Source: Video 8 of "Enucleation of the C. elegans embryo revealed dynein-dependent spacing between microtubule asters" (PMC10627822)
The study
The authors produce C. elegans embryos without chromosomes by mating emb-27 mutant males with klp-18 (RNAi) hermaphrodites, film the centrosomes, and test by RNAi which forces act on the distance between them.

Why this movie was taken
It is one of a set of knockdowns in enucleated embryos. Here gpr-1/2 (required for cortical pulling forces) and dyrb-1 (a dynein subunit required for cytoplasmic pulling forces) are knocked down together. γ-tubulin (centrosomes), histone H2B (chromosomes; polar bodies can carry this signal) and a PH-domain membrane marker are all tagged with GFP, so all appear in one grey channel; the authors did not detect the membrane signal in this individual. Single panel, spinning-disk confocal z-maximum projection, one image per min, clock in h:min. Time 0 is when two discrete sister centrosome spots were first detected, in the period corresponding to the two-cell stage of normal embryos. Yellow arrows in the first frames mark a representative sister pair. Scale bar 10 µm.

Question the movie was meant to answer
How do the position of the centrosomes and the distance between sister centrosomes behave over time when both genes are knocked down?

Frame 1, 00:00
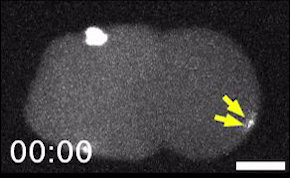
This C. elegans embryo has inherited centrosomes but, by design, no chromosomes, so its sister centrosomes must separate and position themselves without a nucleus or chromosomal spindle. Normally, duplicated centrosomes move apart around the nuclear envelope. Dynein then pulls on their microtubules from two places: the cortex, where GPR-1/2 helps recruit it, and the cytoplasm, where dynein carrying organelles toward the centrosome drags it inward in return, a process that needs DYRB-1. Knocking down both genes should weaken both kinds of pulling, so the movie asks how far sisters still separate, and where they sit, with whatever forces remain.

At time 0, γ-tubulin marks a sister pair only just resolved, roughly a micrometre apart and pressed close to the cortex at one end of the embryo, far from any cell centre. The cytoplasm shows no H2B-bright nucleus; the intense mass at the embryo's edge is most likely a polar body holding the discarded maternal chromosomes. Opposing indentations at mid-embryo show that the surface has furrowed, but without membrane signal I cannot tell whether two cells have fully separated. A smaller bright focus at the edge of the other half, partly behind the clock, could be another centrosome pair or polar-body material.

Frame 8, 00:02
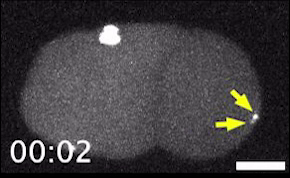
The sister centrosomes have hardly separated: γ-tubulin still marks a bright focus with a fainter partner about a micrometre away, and the pair has slid only 1–2 µm along the cortex without moving inward. That fits weak cytoplasmic pulling, which would otherwise draw centrosomes toward the cell centre, though two minutes is too short to call it a block.

The embryo's surface is changing more. One mid-embryo indentation shifts along the surface and nearly flattens by 00:02, while the opposite one persists. The furrow could be regressing, or two daughter cells could be pressing together after division; a faint dark band between the halves tentatively favours the second. The presumed polar body moves about 3 µm toward the middle, while the small focus on the opposite side moves toward the far end. These opposed shifts suggest that the half carrying them is turning or its cortex is flowing. The focus's identity remains unresolved, so its movement cannot yet be read as centrosome transport.

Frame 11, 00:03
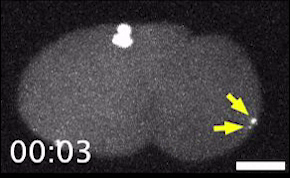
The sister centrosomes remain a tight pair about 1.3–1.5 µm apart, so no measurable separating force acts on them in this minute. The pair shifts about 1 µm back along the cortex, undoing much of its earlier slide, without moving inward, and this reversal is probably passive. The polar body travels 2.5–3 µm past mid-embryo's near side, the unidentified focus moves about 3 µm the opposite way along the other edge, and the persistent indentation shifts about 1.5 µm with it. For this minute all these movements, including the centrosomes', share one rotational sense. The embryo's contents or cortex therefore appear to be turning, perhaps driven by actomyosin, but the centrosome-bearing half has only just joined in, so the turn is not rigid.

The indentation that had nearly flattened is a clear notch again, now offset from its partner, so a simple furrow regression looks less likely. An oblique boundary between two cells would fit, but without membrane signal this stays a guess. The polar-body mass now shows two clearer lobes, consistent with its turning as it is carried along.

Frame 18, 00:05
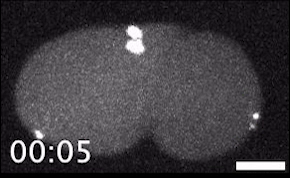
The sister centrosomes have begun to separate even with both pulling pathways targeted. γ-tubulin places them about 1.5 µm apart at 00:03, 1.8 µm at 00:04 and 2.2 µm at 00:05. Both slide together beneath the cortex, reversing their movement of the previous minute, but the brighter one leads by moving about twice as far, and neither moves inward. Cortical flow could carry both and spread them apart if it is uneven. Residual dynein after partial RNAi, or microtubules pushing between the sisters, could also contribute; this movie cannot separate these.

The polar-body mass and the focus at the far end keep their earlier rotational sense, at about 1 and 2 µm/min, while the sister pair now moves in the opposite sense. A single turn of the whole embryo therefore does not fit, and local cortical flow or independent movement of the two halves is more likely. The far focus now looks elongated, perhaps a second sister pair roughly 1 µm apart. The persistent indentation deepens by 2–3 µm as the other flattens again, so the surface is still being remodelled asymmetrically, probably by actomyosin. The polar-body mass splits into two lobes with a thin gap, suggesting two chromatin masses.

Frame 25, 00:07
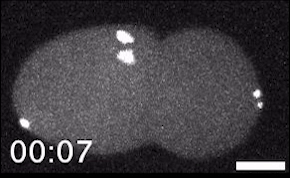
The sister centrosomes are now being carried together rather than pulled apart. γ-tubulin shows them about 2.3 µm apart at 00:05 and 2.4–2.5 µm at 00:06 and 00:07, so the separation has nearly stalled. Meanwhile both slide about 4–4.5 µm around the end of the embryo at matching speed, faster in the second minute, staying beside the cortex. The fainter sister looks brighter, perhaps from γ-tubulin recruitment.

The polar-body mass turns back after 00:05 and now circles in the same sense as the sister pair, while the opposite focus continues in the other sense. No single in-plane rotation explains this. Rolling about the long axis might contribute, since both end foci shift to one side while the chromatin lobes move inward from the edge and spread from roughly 3 to 4 µm. Uneven cortical flow is the alternative. Rolling would also make the projected sister distance a minimum.

The deep indentation becomes about 2 µm shallower, mostly after 00:06, as its partner sharpens again. This alternation could reflect shifting cortical contractility or a turning cell boundary.

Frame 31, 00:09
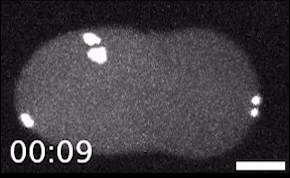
The sister centrosomes stay paired and keep a nearly constant spacing at the cortex, although the embryo around them is still moving strongly. γ-tubulin places them about 2.4–2.6 µm apart throughout. Their shared slide reverses: after 00:07 both move about 1.2–1.6 µm back along the cortex in the first minute, then only 0.5 µm in the second, with no real inward movement, as expected if cytoplasmic pulling is weak. Such back-and-forth travel of a pair at fixed spacing looks passive. The two sisters now look similarly bright, which favours continuing γ-tubulin recruitment, although a change in depth cannot be excluded. The opposite focus also grows and elongates to about 3 µm, still at the cortex, consistent with a second maturing pair whose members are not resolved.

The polar-body lobes meanwhile travel about 6 µm away from mid-embryo, at roughly 3 µm/min and in the opposite rotational sense to the sister pair. One rigid rotation cannot explain this, so local cortical flow is the better guess. The indentations flatten one after the other and both are now shallow, which weakens my alternation idea and makes furrow regression, or two cells pressing together, plausible again.

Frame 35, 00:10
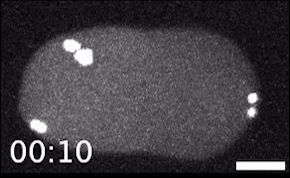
The sister centrosomes part a little further without leaving the cortex. γ-tubulin shows their spacing rising from about 2.5 to 2.9 µm, still too little to distinguish active separation from uneven transport or a change in projected depth. Both also shift inward by about 0.6 µm, but the embryo's nearby end seems to draw in slightly, so this is not evidence for cytoplasmic pulling.

The opposite half moves much faster. Its chromatin lobes travel about 3–4 µm toward the far end and reorient as a pair, while the elongated focus slides about 2.6 µm along the opposite edge toward mid-embryo, turning the same way but staying parallel to the surface. These motions fit that half turning, or a circulating cortical flow. The sister pair's small drift shares this sense, so a common rotation with one half lagging becomes plausible again for this minute. The focus therefore seems carried with the cortex. The mid-embryo indentations are now broad and shallow, but cannot show whether a cell boundary persists.

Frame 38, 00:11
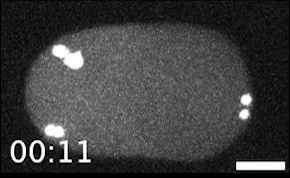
The embryo rounds up and carries its cortical centrosomes with it. Both ends draw in by about 1.3–1.4 µm while mid-embryo widens by 2–3 µm; one indentation disappears and the other leaves only a trace. Relaxing actomyosin tension at the middle would do this, so furrow regression gains weight, though two tightly pressed cells remain possible without a membrane signal.

The sister centrosomes shift inward by about 1.4 µm, but the nearby surface retreats as far, so they have not left the cortex and cytoplasmic pulling need not be invoked. γ-tubulin shows a spacing of 2.9–3.0 µm, essentially unchanged, so the reshaping does not drive them apart.

In the other half, the focus slides about 3.4 µm along the edge and now shows two lobes about 1.7 µm apart, strengthening its reading as a second sister pair. The chromatin lobes move 2–2.5 µm toward the far end in the same rotational sense, so turning or circulating cortical flow continues there.

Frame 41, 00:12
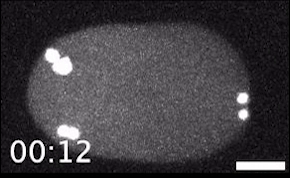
Both sister pairs now widen a little while staying at the cortex, so some separating influence persists with both pulling pathways knocked down. At the nearer end, γ-tubulin shows spacing rising from about 3.0 to 3.3 µm, as one sister moves about 0.8 µm and its partner only 0.3 µm. The surface there retreats about 0.5 µm, so the shift is mostly reshaping rather than centration. The other pair lengthens by about 0.5 µm as its two lobes become more distinct, supporting two separating centrosomes. Uneven cortical flow, microtubule pushing or residual dynein remain possible, and small changes in tilt could mimic part of either increase.

That second pair slides nearly 3 µm along the edge toward mid-embryo, while the chromatin lobes move 2–2.5 µm the other way around the same half. This steady circulation suggests passive transport. The embryo continues to round slightly: the last indentation flattens while at most a faint dip appears opposite, which leaves the furrow-regression question open.

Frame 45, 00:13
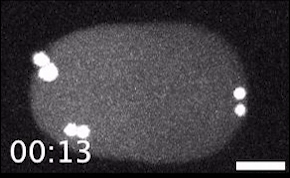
Both sister pairs stay at the cortex while the embryo turns beneath its shell, so the centrosomes are probably being carried rather than centred. The chromatin lobes, the second pair and the nearer pair now all move in one rotational sense, by roughly 2.4–3.2, 1.5–1.9 and 1.1 µm. A common rotation fits this direction, but the unequal speeds mean it is not rigid; cortical flow or slippage probably adds to it. One chromatin lobe now projects beyond the cytoplasm's edge, strengthening its identity as polar-body material on the embryo's surface, which would report surface movement.

γ-tubulin shows the second pair spreading from about 2.1 to 2.6 µm as its leading member moves further, and the two lobes are now clearly distinct. The nearer sisters hold at 3.3–3.4 µm, moving together. Separation is therefore uneven between pairs, although tilt could contribute. Both ends draw in slightly, so the nearer pair's small inward shift again largely follows the surface.

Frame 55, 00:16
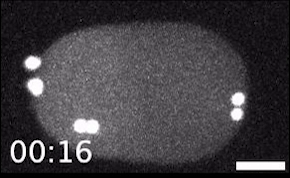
The rotation slows, and neither sister pair keeps separating. γ-tubulin shows the nearer pair peaking at about 3.5 µm at 00:14 and returning to 3.1–3.2 µm, while the second pair stays around 2.5 µm, with one brief wider reading. The earlier spreading therefore has little sustained drive, as expected with both pulling pathways weakened, although tilt could shorten a projected spacing.

The nearer pair slides only about 1 µm along the cortex, mostly after 00:14. The second drifts about 2 µm and now projects farther inside the edge. Rolling over the embryo's surface could do this, as could inward transport by residual dynein.

The two chromatin lobes, probably two polar bodies, separate from about 3 to 4.9 µm and move to or beyond the cytoplasm's edge. After 00:14 the outer one almost stops while its partner continues, so the outer is probably held by the eggshell. This qualifies my last note: only the moving body may report surface movement.

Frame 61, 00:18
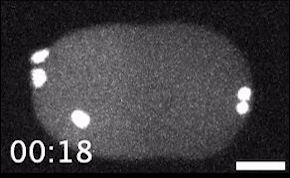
The embryo may be starting another round of contraction while its sister centrosomes draw closer in projection. γ-tubulin shows the nearer pair going from about 3.1 to 2.9 µm, close to measurement noise, but the second pair shortens from about 2.4 to 1.8 µm by 00:17 and then merges into one oblique oval. Those sisters could be converging without sustained outward pulling, or the pair could be tilting in depth; a projection cannot distinguish these.

The polar bodies and both pairs all shift by about 1–1.8 µm toward the same long side, while that side of the outline does not follow. Rolling about the long axis fits this and could carry the second pair, now about 4–5 µm inside the edge, without cytoplasmic pulling. After 00:17 the embryo also shifts about 1 µm lengthwise as a whole, without elongating, and the nearer pair moves with its end and stays at the cortex.

Mid-embryo narrows by about 1 µm in the same minute and faint opposed dips appear, perhaps renewed actomyosin furrowing. The outer polar body moves again, partly with this lengthwise shift but also about 1 µm sideways along the surface, so it was not permanently held by the eggshell as I suggested.

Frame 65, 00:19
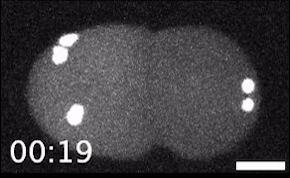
The embryo now contracts strongly at its middle, as expected if actomyosin tension is returning. The opposed dips become clear notches, one much deeper, the waist narrows by about 3 µm and both ends extend. This could be a renewed furrow after the first regressed, or two pressed cells rounding up as they enter mitosis; either suggests that the cell cycle continues without chromosomes. The cytoplasm on the polar-body side is still distinctly brighter, and the step in brightness falls at the new waist. This favours two cells whose contents have not mixed, although uneven illumination or depth could add to it.

The polar bodies race about 6.5 µm along the surface back toward mid-embryo, reversing their earlier course. Cortical flow toward the furrow would do this, since both centrosome pairs move far less.

In the nearer pair, γ-tubulin shows spacing jumping from about 2.9 to 4.0 µm, the largest minute-to-minute increase so far. Local cortical stretching, microtubule pushing or residual dynein could drive this, as could a change in tilt. The sisters follow the extending end outward but lag it by under 1 µm, so there is no centration. The second pair remains one oval but swings its axis, showing that it is reorienting while its true spacing stays hidden.

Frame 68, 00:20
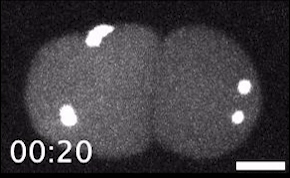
The nearer sister centrosomes now separate strongly, so a substantial separating influence remains despite the double knockdown. γ-tubulin shows their spacing leaping from about 3.8 to 6.3 µm. One sister moves about 3.3 µm while its partner moves under 1 µm, and the embryo's nearby end hardly retreats. The mobile sister also sits about 1.5 µm deeper in projection, so this is the first inward shift that reshaping cannot easily explain. Residual dynein or microtubule pushing could drive it, as could uneven cortical flow combined with rolling.

Both notches deepen, the waist narrows by another 2.5 µm or so, and a faint dark band links them. Two cells rounding up against each other is therefore more plausible, though a renewed furrow is not excluded.

The polar bodies travel about 7.5 µm, still toward the middle, but the second pair shifts 1.5 µm away from it. Both movements, the notch shifts and the mobile sister share one rotational sense, so circulation fits better than my earlier flow toward the furrow. The second pair's oval swings again without lengthening.

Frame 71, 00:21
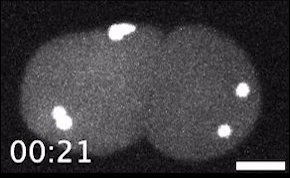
The nearer sister centrosomes keep moving apart at an undiminished rate, so the separating influence that emerged around 00:19 is sustained despite the double knockdown. γ-tubulin shows their spacing rising from about 6.3 to 9.2 µm. The same sister again does nearly all the moving, about 4 µm against 0.7 µm for its partner. Its path largely follows the curve of the cortex, with perhaps 1 µm of extra depth, so transport around the periphery fits better than centration. Uneven circulating flow, residual dynein or microtubule pushing remain possible.

The second pair resolves again into two lobes about 2.3 µm apart and shifts about 1.4 µm toward its extending end. It separates far less, at least in projection, so the drive differs between the two halves.

The polar bodies slow to about 4.6 µm/min, in the same rotational sense. The notches shift in opposite directions along the surface and one deepens by about 2 µm, leaving the waist oblique. Two cells skewing against each other would fit this, as would a turning furrow.

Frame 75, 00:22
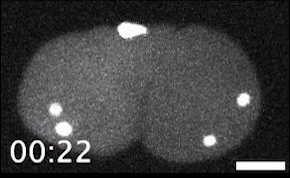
Both sister pairs now separate, so the separating influence acts in both halves of the embryo despite the double knockdown. γ-tubulin shows the second pair's spacing nearly doubling, from about 2.3 to 4.3 µm, and its sisters move in opposite directions by roughly 1.0 and 1.3 µm. A single shared drift cannot explain this. Microtubule pushing between sisters or residual dynein gains weight, although diverging cortical flow or a change in tilt could still contribute.

The nearer pair widens more slowly than before, from about 9.2 to 10.9 µm. The mobile sister continues about 3.6 µm around the periphery, but its partner now follows by about 1.9 µm in the same rotational sense, so circulation probably carries both. Neither heads clearly toward the cell centre.

The polar bodies slow to about 2 µm/min in that same sense. Both notches shift with them and become shallower, suggesting that tension at the waist is easing, while the dark oblique band persists and keeps two abutting cells plausible.

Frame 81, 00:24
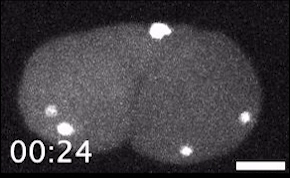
The nearer sister centrosomes keep parting, but more slowly, and circulation carries both around the periphery. γ-tubulin shows their spacing rising from about 10.9 to 12.6 and then 13.9 µm. After 00:23 the two sisters move by similar amounts, about 3.3 and 3.0 µm, in the same rotational sense, as do the accelerating polar bodies and the persistent notch. Shared flow could therefore explain much of the travel. The widening may come from one sister outpacing the other, through residual dynein, microtubule pushing or uneven flow, but equal travel from a sharply curved end onto a flatter side would also lengthen the straight line between them. Neither sister centres.

The second pair does not join this circulation. It widens from about 4.3 to 4.9 µm by 00:23 and then stalls, so the halves behave independently, which with the persisting dark band favours two cells.

γ-tubulin weakens at three of the four centrosomes, by roughly a quarter to a third, and the faintest becomes ragged. They may be shedding pericentriolar material, as normal centrosomes do on leaving mitosis, although depth could contribute. The opposite notch nearly flattens, consistent with relaxing tension.

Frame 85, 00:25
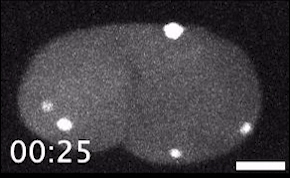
The embryo's circulation now carries both sister pairs in one rotational sense along with the polar bodies and the remaining notch, so much of the centrosome movement is probably passive. In the nearer pair, γ-tubulin shows the sisters travelling about 2.2 and 2.4 µm around the cortex while their straight-line spacing rises from about 13.9 to 15.4 µm. With the two sisters moving so equally, the geometry of the curved end can account for the widening, so no extra separating force needs to be invoked this minute. Neither sister centres, as expected with cytoplasmic pulling weakened.

The second pair, which had not joined the circulation, now drifts about 1 µm the same way. Its spacing stays near 5 µm, so its separation remains stalled.

The faintest centrosome and the leading sister of the nearer pair dim further, which fits continued γ-tubulin loss, though depth could contribute. The notch opposite the remaining one is gone, but the dark band persists, so two abutting cells stay plausible.

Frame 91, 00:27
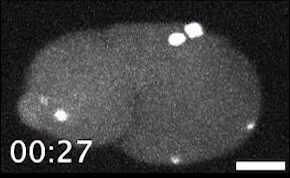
The half holding the second pair now deforms locally: its end puts out a rounded lobe about 6–7 µm across while the cortex beside it draws in by 1–2 µm. The lobe is just visible at 00:26 and distinct at 00:27. A bleb pushed out by renewed actomyosin tension is my best guess, though a misplaced furrow could also pinch the end. The faint sister lies near its neck, so it could be influencing the local cortex.

γ-tubulin keeps fading and its foci shrink, supporting pericentriolar material loss after mitosis. The nearer sisters widen from about 15.4 to 16.8 µm, but they no longer share a circulation: each ends about 1–1.5 µm farther out, against the cortex. Opposite outward shifts suggest pushing or residual pulling, though a local cortical change or rolling could contribute. The second pair stays near 5 µm, then shortens to 4.5 µm as its end deforms.

The polar bodies resolve into two after 00:26, probably through rolling. The notch and oblique dark band persist, keeping two cells plausible.

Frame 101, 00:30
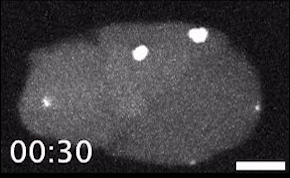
The embryo's cortex appears to slip beneath its shell again, probably carrying the centrosomes with it. In the nearer pair, γ-tubulin shows spacing levelling at about 17.2–17.5 µm. After 00:28 both sisters slide along the cortex in one rotational sense, by about 1.6 µm and then 2.4 µm, so transport continues with little further separation and no centration.

The polar bodies part from about 4 to 12 µm because one travels roughly 8 µm along the embryo, slowing each minute, while the other stays within about 1.5 µm. Rolling alone, my earlier explanation, is therefore insufficient: the stationary one may be held by the shell while the other rides the surface.

In the other half, the brighter centrosome moves about 4 µm in the opposite sense and lies about 6 µm inside the projected edge, so it is either away from the cortex or beside the upper or lower surface. Its faint sister is lost after 00:28, so their spacing becomes unknown, as γ-tubulin keeps fading. The lobe is reabsorbed by 00:28 and a smaller one appears briefly nearby, favouring blebbing over a misplaced furrow. The old notch flattens as one opposite sharpens, so mid-embryo remodelling continues.

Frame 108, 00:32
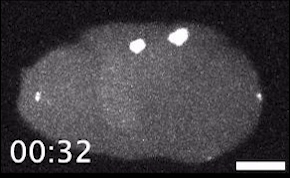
The centrosome cycle appears to be restarting without a nucleus. From 00:31, γ-tubulin resolves the visible centrosome of the second pair into two small lobes about 1 µm apart, and the leading sister in the other half also elongates. Both resemble the just-resolved pair at time 0, so these are probably centrioles separating into new sister pairs, though fragmenting pericentriolar material remains possible.

The older nearer sisters stop widening: their spacing falls from about 17.3 to 16.3 µm as the very faint trailing one travels about 3.5 µm along the cortex and the leading one 2.4 µm, in the same rotational sense. Uneven cortical flow could explain this. The splitting centrosome instead approaches its own end by about 1.5 µm, so nothing centres.

The polar bodies close from about 12 to 8.5 µm as the one at the edge moves 4 µm, so any anchoring by the shell is temporary. The deep notch flows about 4 µm and becomes shallower, while a broad dip forms opposite.

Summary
Without chromosomes or a nuclear envelope to organise them, the centrosomes of this embryo appear to keep cycling, but with both pulling pathways targeted the sisters part late, together with strong surface contraction and circulation. At 00:00 γ-tubulin marks a just-resolved sister pair beside the cortex; a second probable pair lies in the other half. Both brighten until about 00:17, consistent with γ-tubulin recruitment. The marked sisters remain only 2–3.7 µm apart from 00:05 through 00:18, while the embryo rounds up (00:11–00:16) and its polar bodies circulate. From 00:19 the middle contracts, presumably through actomyosin, and the marked sisters part rapidly, reaching about 11 µm at 00:22 and 17 µm by 00:27–00:30. The second pair stalls near 5 µm. From about 00:22 γ-tubulin fades, suggesting loss of pericentriolar material, and at 00:31–00:32 one remaining centrosome resolves into two small foci, probably a new sister pair. Whether the halves are separate cells remains unproven, although two abutting cells best fit the dark band, the recurring notches and the lastingly unequal cytoplasmic brightness.

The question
The movie answers this for one embryo. The marked sisters start about 1 µm apart, stay at 2–3.7 µm (00:05–00:18), separate mainly between 00:19 and 00:24, and plateau near 17 µm before ending at about 16.5 µm (00:32). They begin and end at the cortex, lie about 4 µm inside it at most during the fast phase (00:20–00:22), and show no sustained centration. The second pair reaches only about 5 µm before one sister is lost after 00:28; it projects up to 6 µm inside the edge, at unknown depth. The early phase differs most from the study's otherwise unperturbed enucleated embryo (Video 4), whose marked sisters are about 5 µm apart at 00:04 and 9 µm at 00:06, against 1.8 and 2.5 µm here. Early spacing is thus probably what the targeted pulling provides, whereas a later separation survives. That later step also appears in the dynein heavy-chain knockdown (Video 7) and, in nucleated one-cell embryos, with dhc-1 alone but not with dhc-1 and nmy-2 together (Video 10). Myosin-driven cortical flow is therefore the leading explanation here, though single embryos, projected distances and unknown knockdown efficiency leave residual dynein and microtubule pushing possible.

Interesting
First, γ-tubulin rise, mid-embryo contraction with sister separation, and γ-tubulin fall occur in sequence, ending in probable centrosome splitting. The cell-cycle oscillator probably runs without chromosomes. I am fairly confident of the order, less of the cause. A cyclin B or CDK reporter and a centriole marker could test it.

Second, the polar bodies and centrosomes often travel together, as at 00:24–00:25, polar-body movement reverses at 00:19, and the marked pair slides back and forth at nearly fixed spacing before 00:09. Cortical flow could therefore transport centrosomes, and uneven flow could separate them. My confidence is moderate, because rolling or unequal anchoring could mimic this, and at times (00:03–00:05, 00:07–00:09) polar bodies and sisters move in opposite senses. Labelled myosin in unprojected stacks, combined with acute NMY-2 inactivation in this double knockdown, would discriminate.

Third, the two pairs separate very differently, and a transient lobe forms at the second pair's end at 00:27. The halves may differ in cortical contractility, perhaps reflecting retained polarity. My confidence is low, since tilt hides distance. PAR-2 imaging, three-dimensional tracking and more embryos would test whether the asymmetry is real.

